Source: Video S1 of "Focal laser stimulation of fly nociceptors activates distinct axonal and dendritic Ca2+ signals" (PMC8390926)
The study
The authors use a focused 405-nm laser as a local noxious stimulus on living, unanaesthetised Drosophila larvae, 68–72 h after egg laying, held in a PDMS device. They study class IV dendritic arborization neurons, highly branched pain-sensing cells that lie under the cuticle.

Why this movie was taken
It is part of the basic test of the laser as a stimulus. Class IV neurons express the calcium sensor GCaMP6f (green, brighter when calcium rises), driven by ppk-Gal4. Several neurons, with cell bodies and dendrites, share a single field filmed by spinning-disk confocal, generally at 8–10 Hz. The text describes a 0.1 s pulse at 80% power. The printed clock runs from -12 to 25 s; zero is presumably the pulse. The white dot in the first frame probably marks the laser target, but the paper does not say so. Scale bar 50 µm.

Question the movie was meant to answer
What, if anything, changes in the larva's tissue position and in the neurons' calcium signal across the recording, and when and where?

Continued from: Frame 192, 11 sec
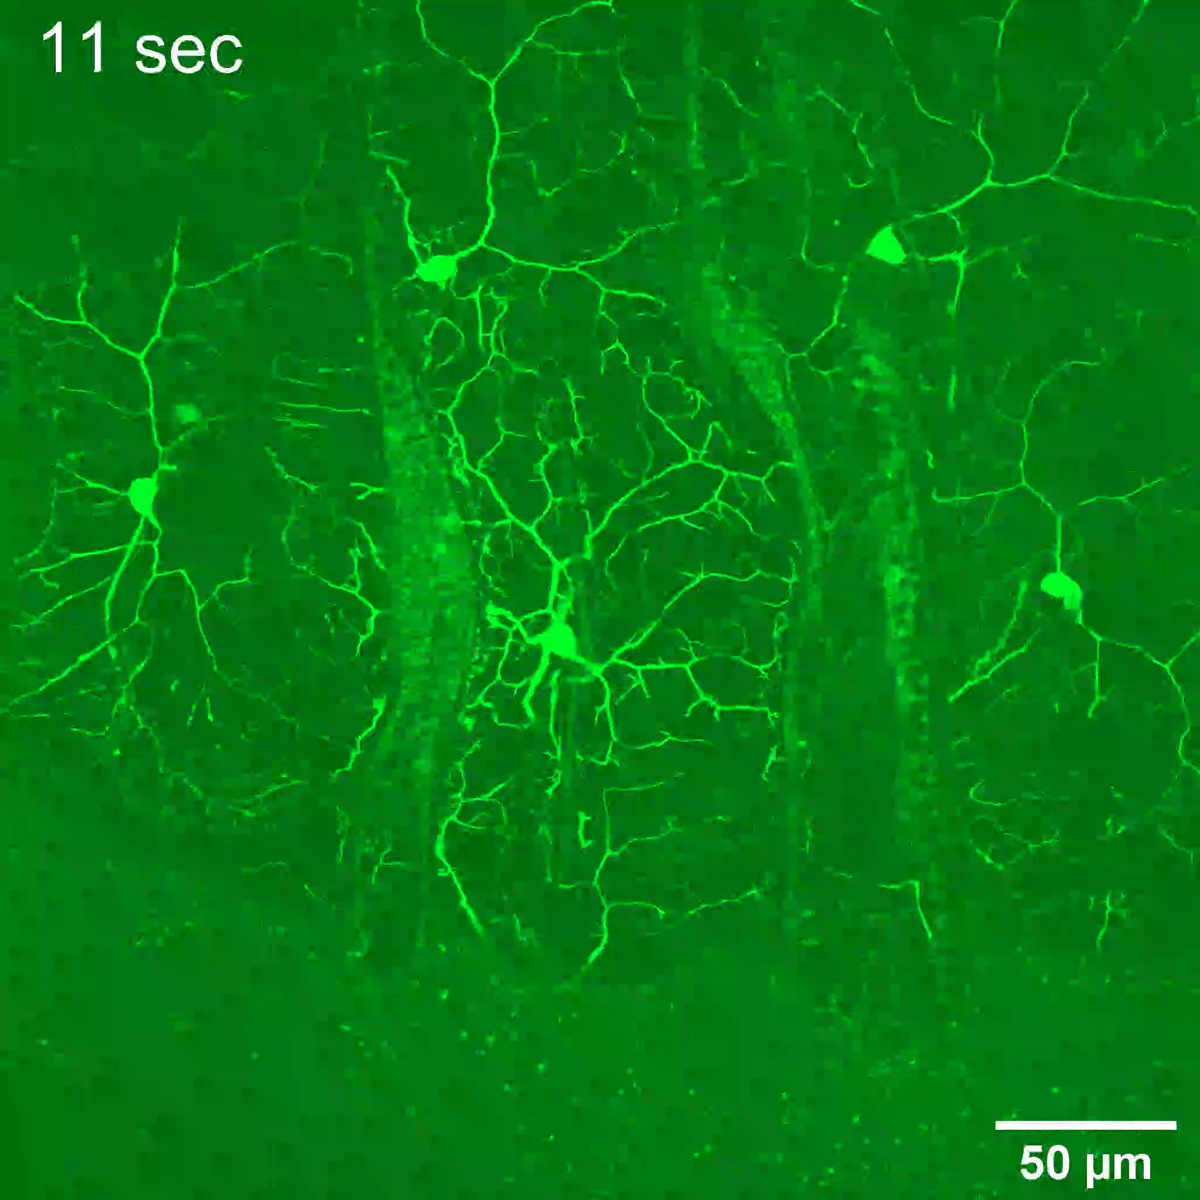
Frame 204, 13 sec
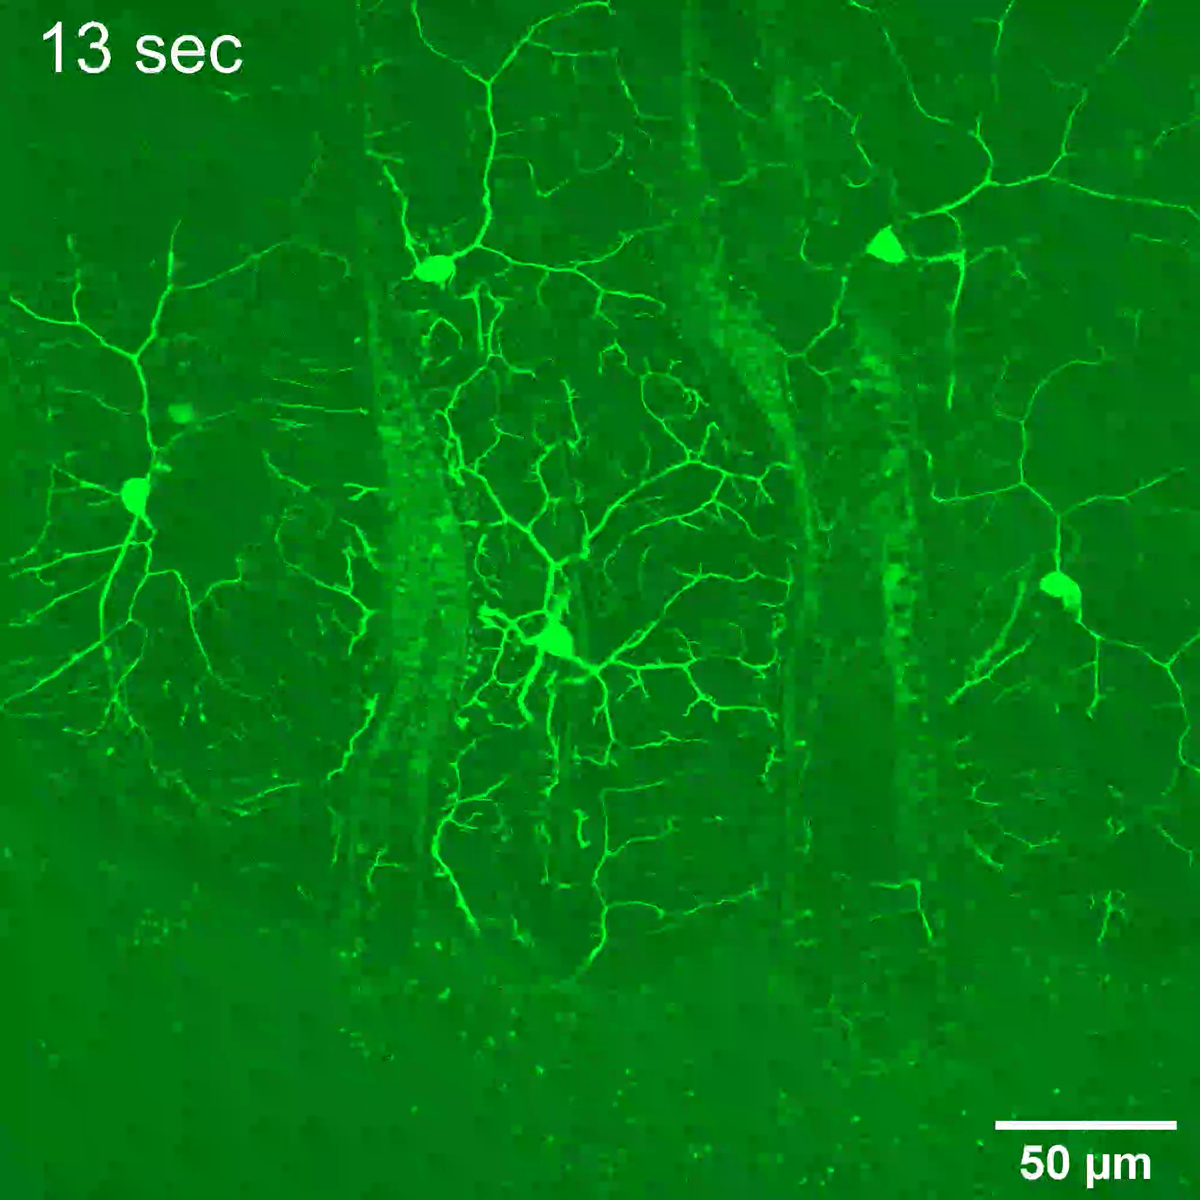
The larva's body wall is still lengthening, and faster than in the last interval. The neuron in the adjoining column and the dendrites at the far edge of the fold slide about 2 µm farther from the nearer border, up from about 0.5 µm. The central soma and main branch point follow by about 1.1–1.3 µm and the neuron above by about 0.6 µm, while the border-side central branches move only about 0.4 µm and the neurons past that border hold still. The folded skin is therefore opening by nearly a micrometre, and the central arbor is being drawn out on both sides of its soma. Creep this uneven fits tissue slipping past friction, or muscle tone dropping in small steps, better than a single smooth viscoelastic relaxation. The movement is small and toward length, so it is not a second contraction. The branches above the crease, previously interrupted there, can now be followed across it, which supports folding rather than severing.

GCaMP6f still reports raised calcium in the central dendrites, which dim by only a few percent here, and no neighbour brightens as the skin moves. Gentle restretching thus evokes no visible calcium response in them.

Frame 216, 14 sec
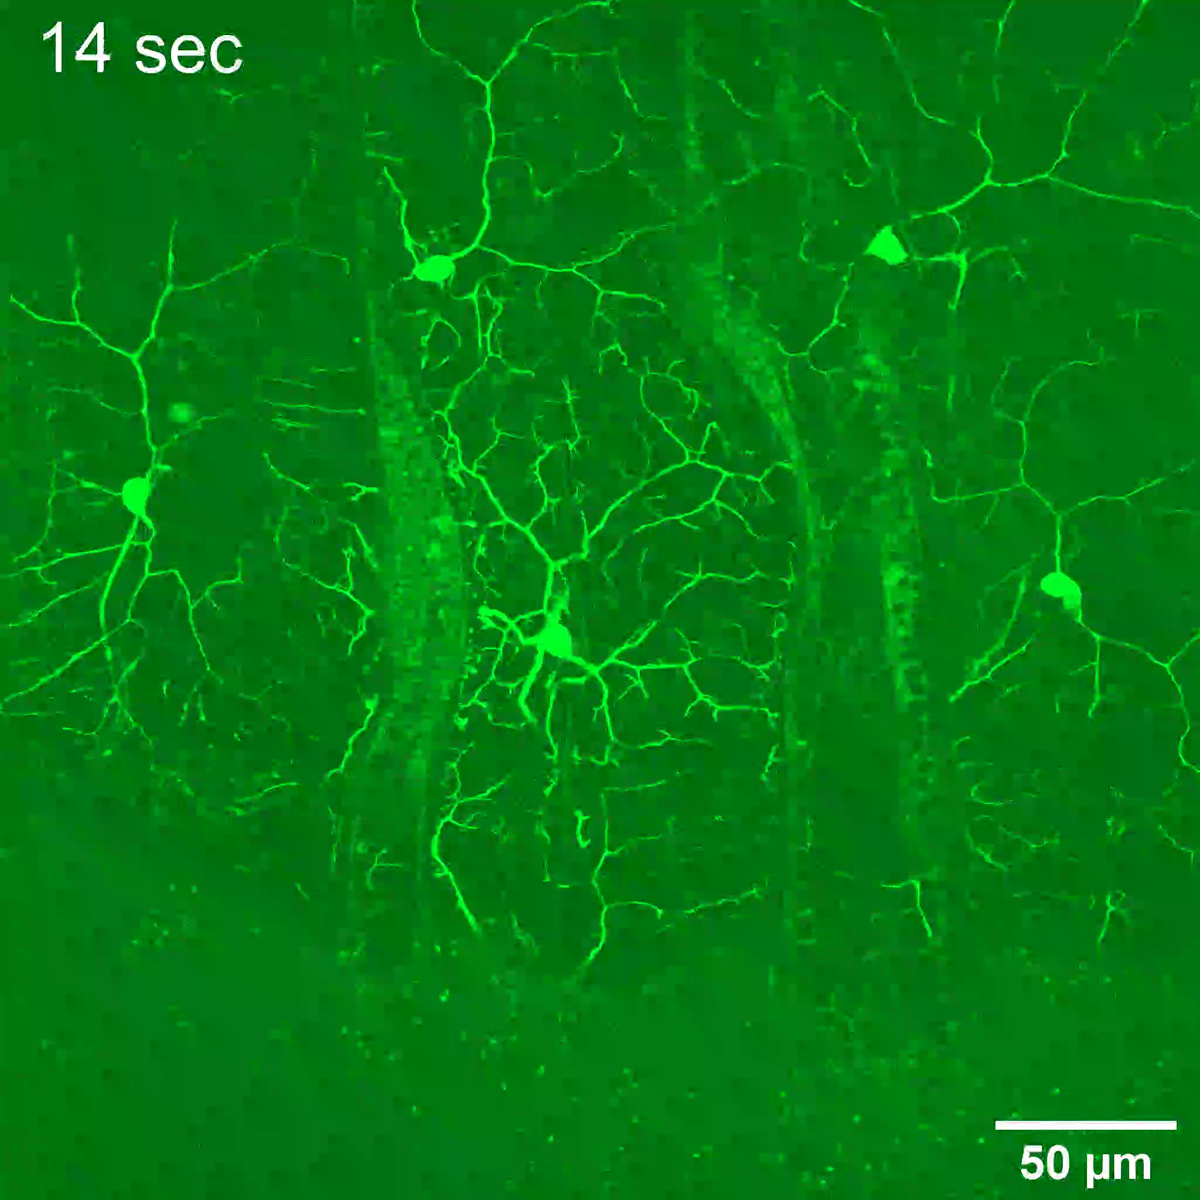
The larva's body wall has now come to rest: over about a second and a half, no soma or main dendritic fork shifts by more than about 0.3 µm, including the neuron in the adjoining column that slid about 2 µm in the last interval. A pause right after a faster step supports uneven creep, with tissue catching and slipping against friction or muscle tone dropping in small steps. One still interval cannot show that relaxation is finished. The fold beside the central neuron remains, so the skin is being held short of its resting length, and no second contraction starts.

The central dendrites still outshine their neighbours', so GCaMP6f reports calcium that remains raised even with the tissue still. The border-side branches nevertheless dim by several percent while nothing moves and most neighbours barely change, so movement cannot explain this part of the decline and calcium is probably clearing. Whether slow clearance, continued entry or leak through injured membrane sets its pace is not separated. The neighbours show no rise, and the central branches show no new breaks or beading.

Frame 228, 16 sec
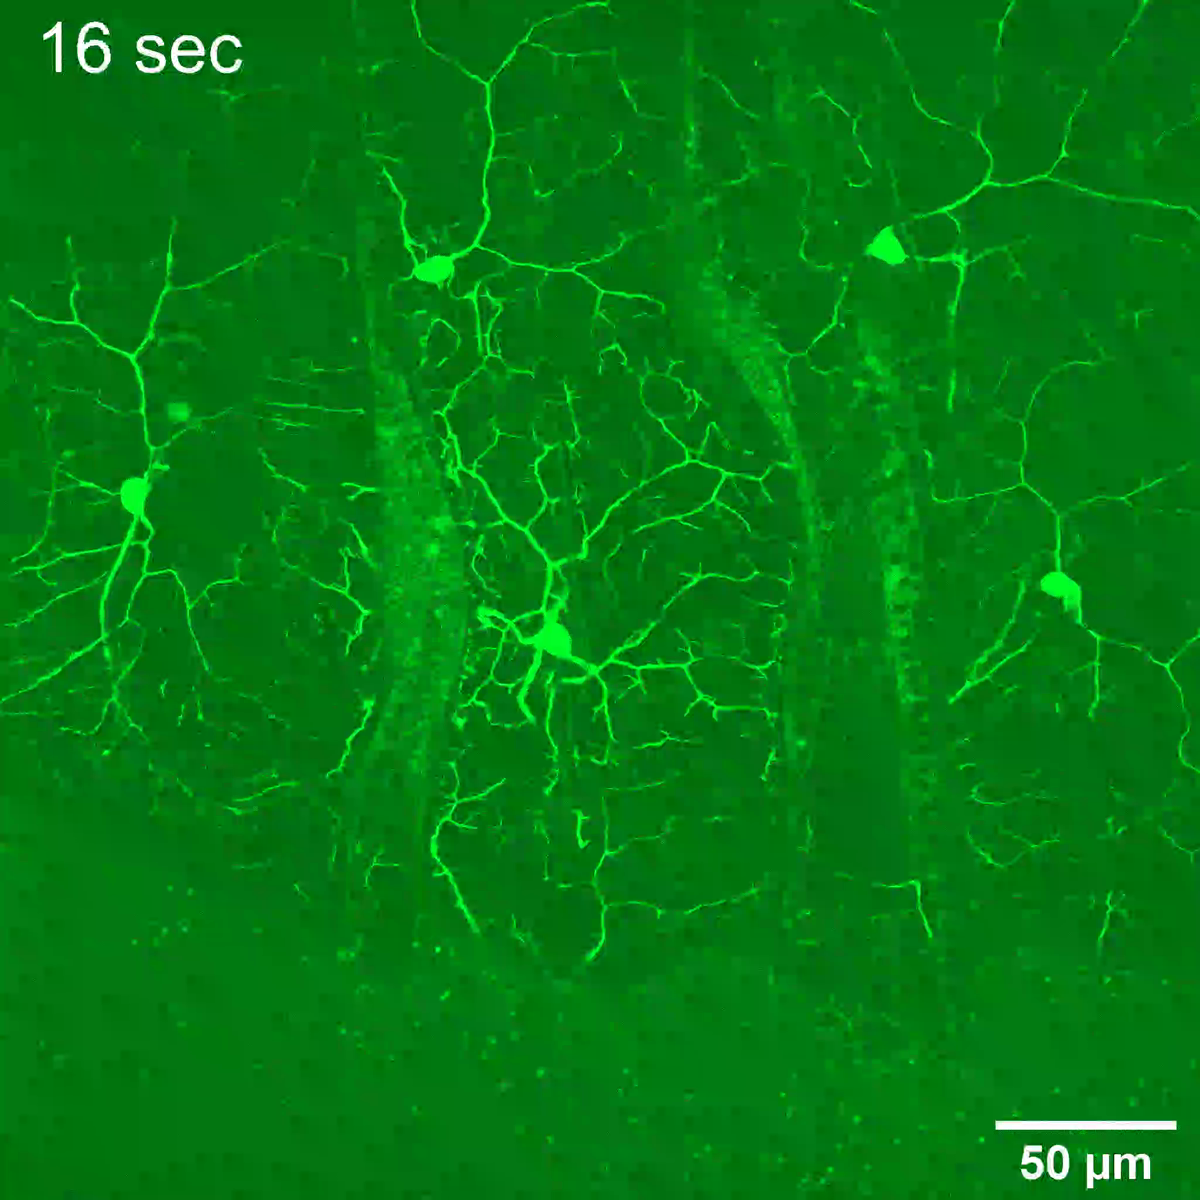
The larva's body wall resumes its slow lengthening after the pause, but only slightly and mainly near the fold. The neuron in the adjoining column, its nearest dendritic fork and the fold itself creep together about 0.5–0.7 µm farther from the nearer border, almost all in the last part of the interval. The central dendrites closest to the fold follow by about 0.3–0.4 µm, the central branch point and the neuron above by about 0.2 µm, which is measurement error, and the neurons past the border hold still. The slight lengthening therefore lies between the fold and the central branch point, in the skin carrying that side of the central arbor, and the fold persists. The stillness in my last note was a pause, not an endpoint. Slow loss of muscle tone or cuticle recoil against friction would still explain this, and there is no second contraction.

The central dendrites remain brighter than those of their neighbours some 16 seconds after the pulse, but their border-side branches have dimmed by a few percent more. GCaMP6f thus reports calcium that is still raised and slowly falling. The neighbours show no rise, and the central branches no new breaks.

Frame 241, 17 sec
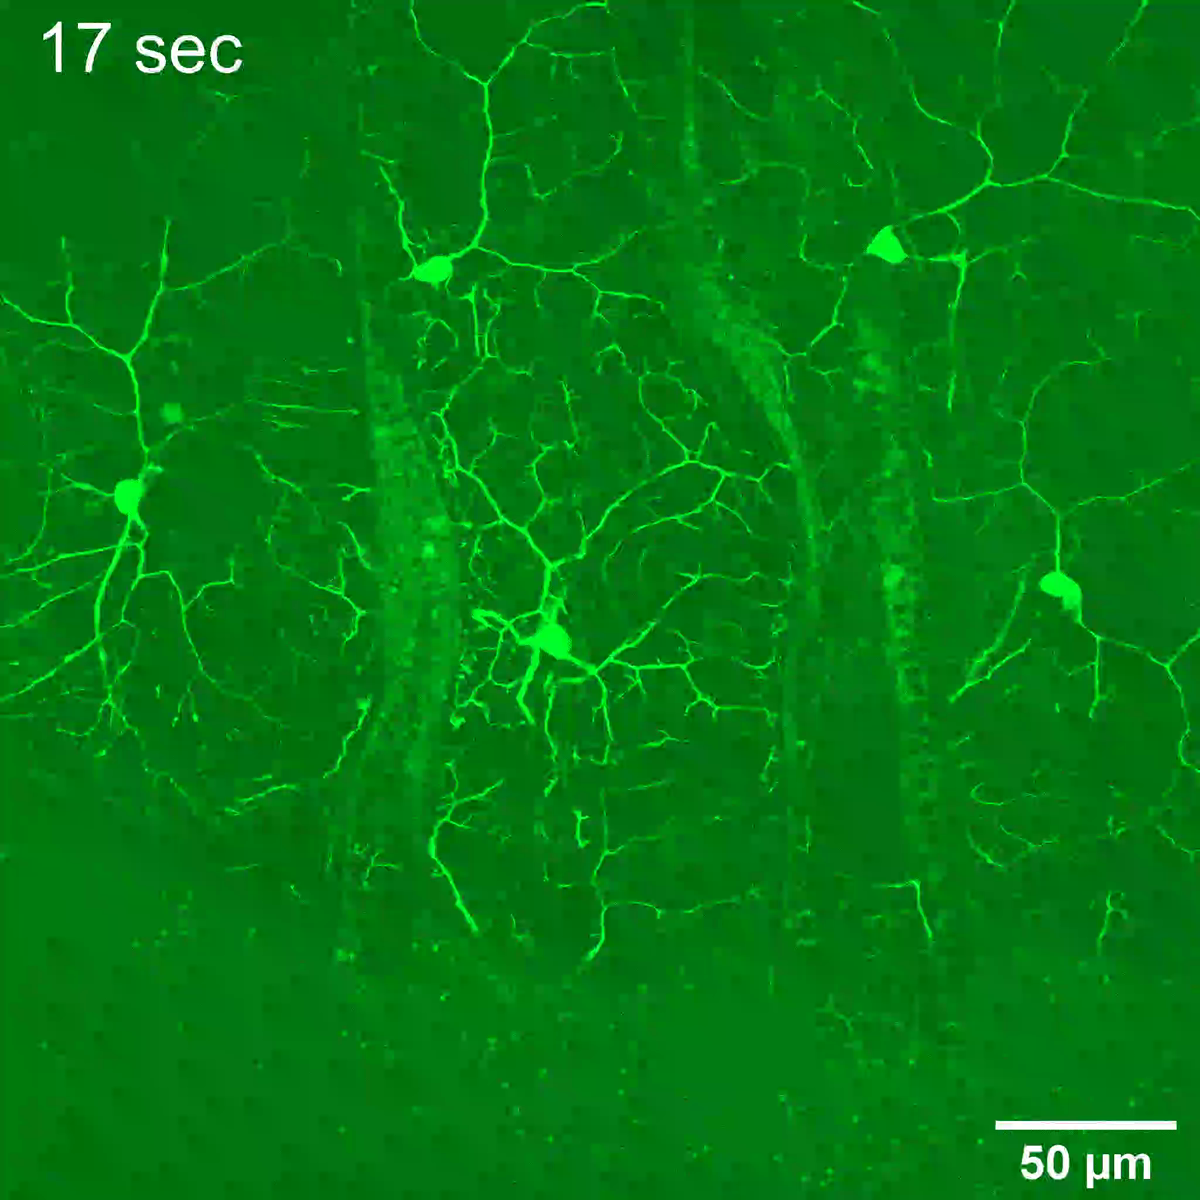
The larva's body wall keeps lengthening, now faster. The neuron in the adjoining column and the dendrites at the far edge of the fold creep another 1.5–1.6 µm away from the nearer border, and the fold follows by about 1.2 µm, about two to three times their last step. The central dendrites nearest the fold are drawn about 0.9 µm outward and the central soma and branch point about 0.5–0.6 µm, while the border-side branches move only about 0.2 µm and the neurons past the border stay put. The stretch is thus graded: it runs across the fold and through the fold side of the central arbor rather than opening at one place. The neuron above shifts by about 0.4 µm. Alternating slow and fast phases fit regions of skin releasing in turn, through local slip against friction or uneven loss of muscle tone. No second contraction appears.

The central dendrites still outshine their neighbours', so calcium probably remains raised, though the border-side branches have dimmed by about another 5% of their 5 s brightness. Fine branches sharpen in the adjoining arbor as compression clears, which is not evidence of delayed neighbour activation. The stretched central branches stay continuous where visible.

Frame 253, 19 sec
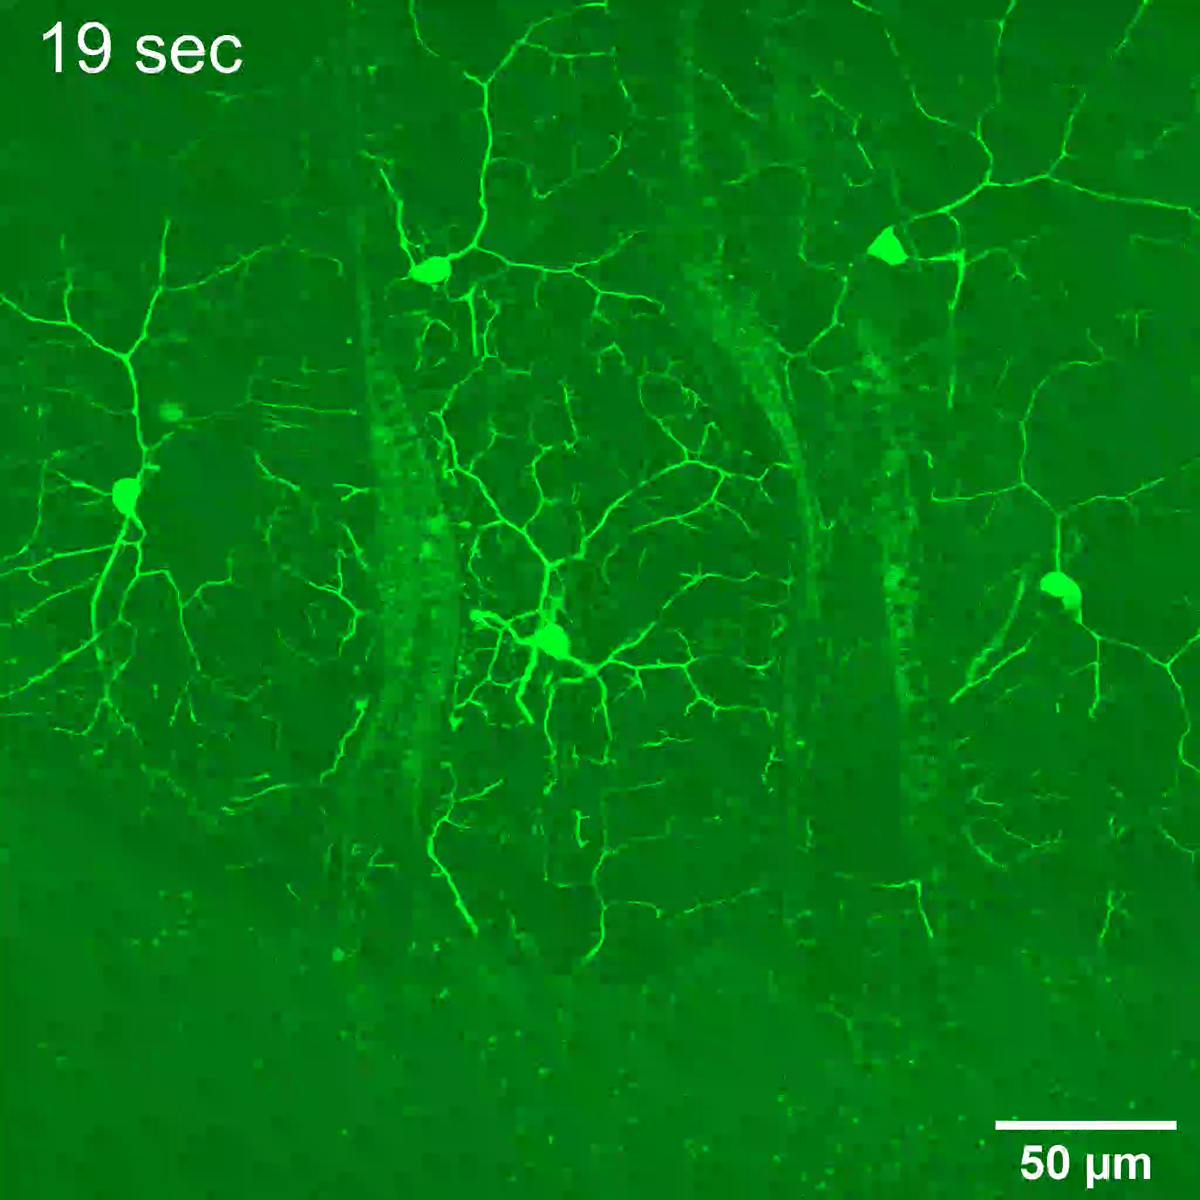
The larva's body wall has almost stopped lengthening again after the faster release of the last interval. The neuron in the adjoining column and the neuron above the central cell each creep about 0.5–0.6 µm away from the nearer border. The fold, the dendrites beside it and the central soma and branch point follow by about 0.3–0.5 µm, close to measurement error, and the neurons past the border hold still. Another slow phase after a faster one supports stop-and-go recovery, with skin catching against friction or muscle tone falling unevenly. The persistent fold shows that the resting length has not been regained. No second contraction starts.

The main central dendrites still outshine those of the neighbours, so GCaMP6f suggests calcium remains above baseline some 19 seconds after the pulse. Their border-side branches are a little dimmer again, at just over half their 5 s brightness. The finest branches soften in several arbors at once, and so does texture in the non-neuronal bands. That fits compression, so the loss of fine twigs is not good evidence that calcium has now cleared or that branches have been lost. The neighbours show no delayed rise.

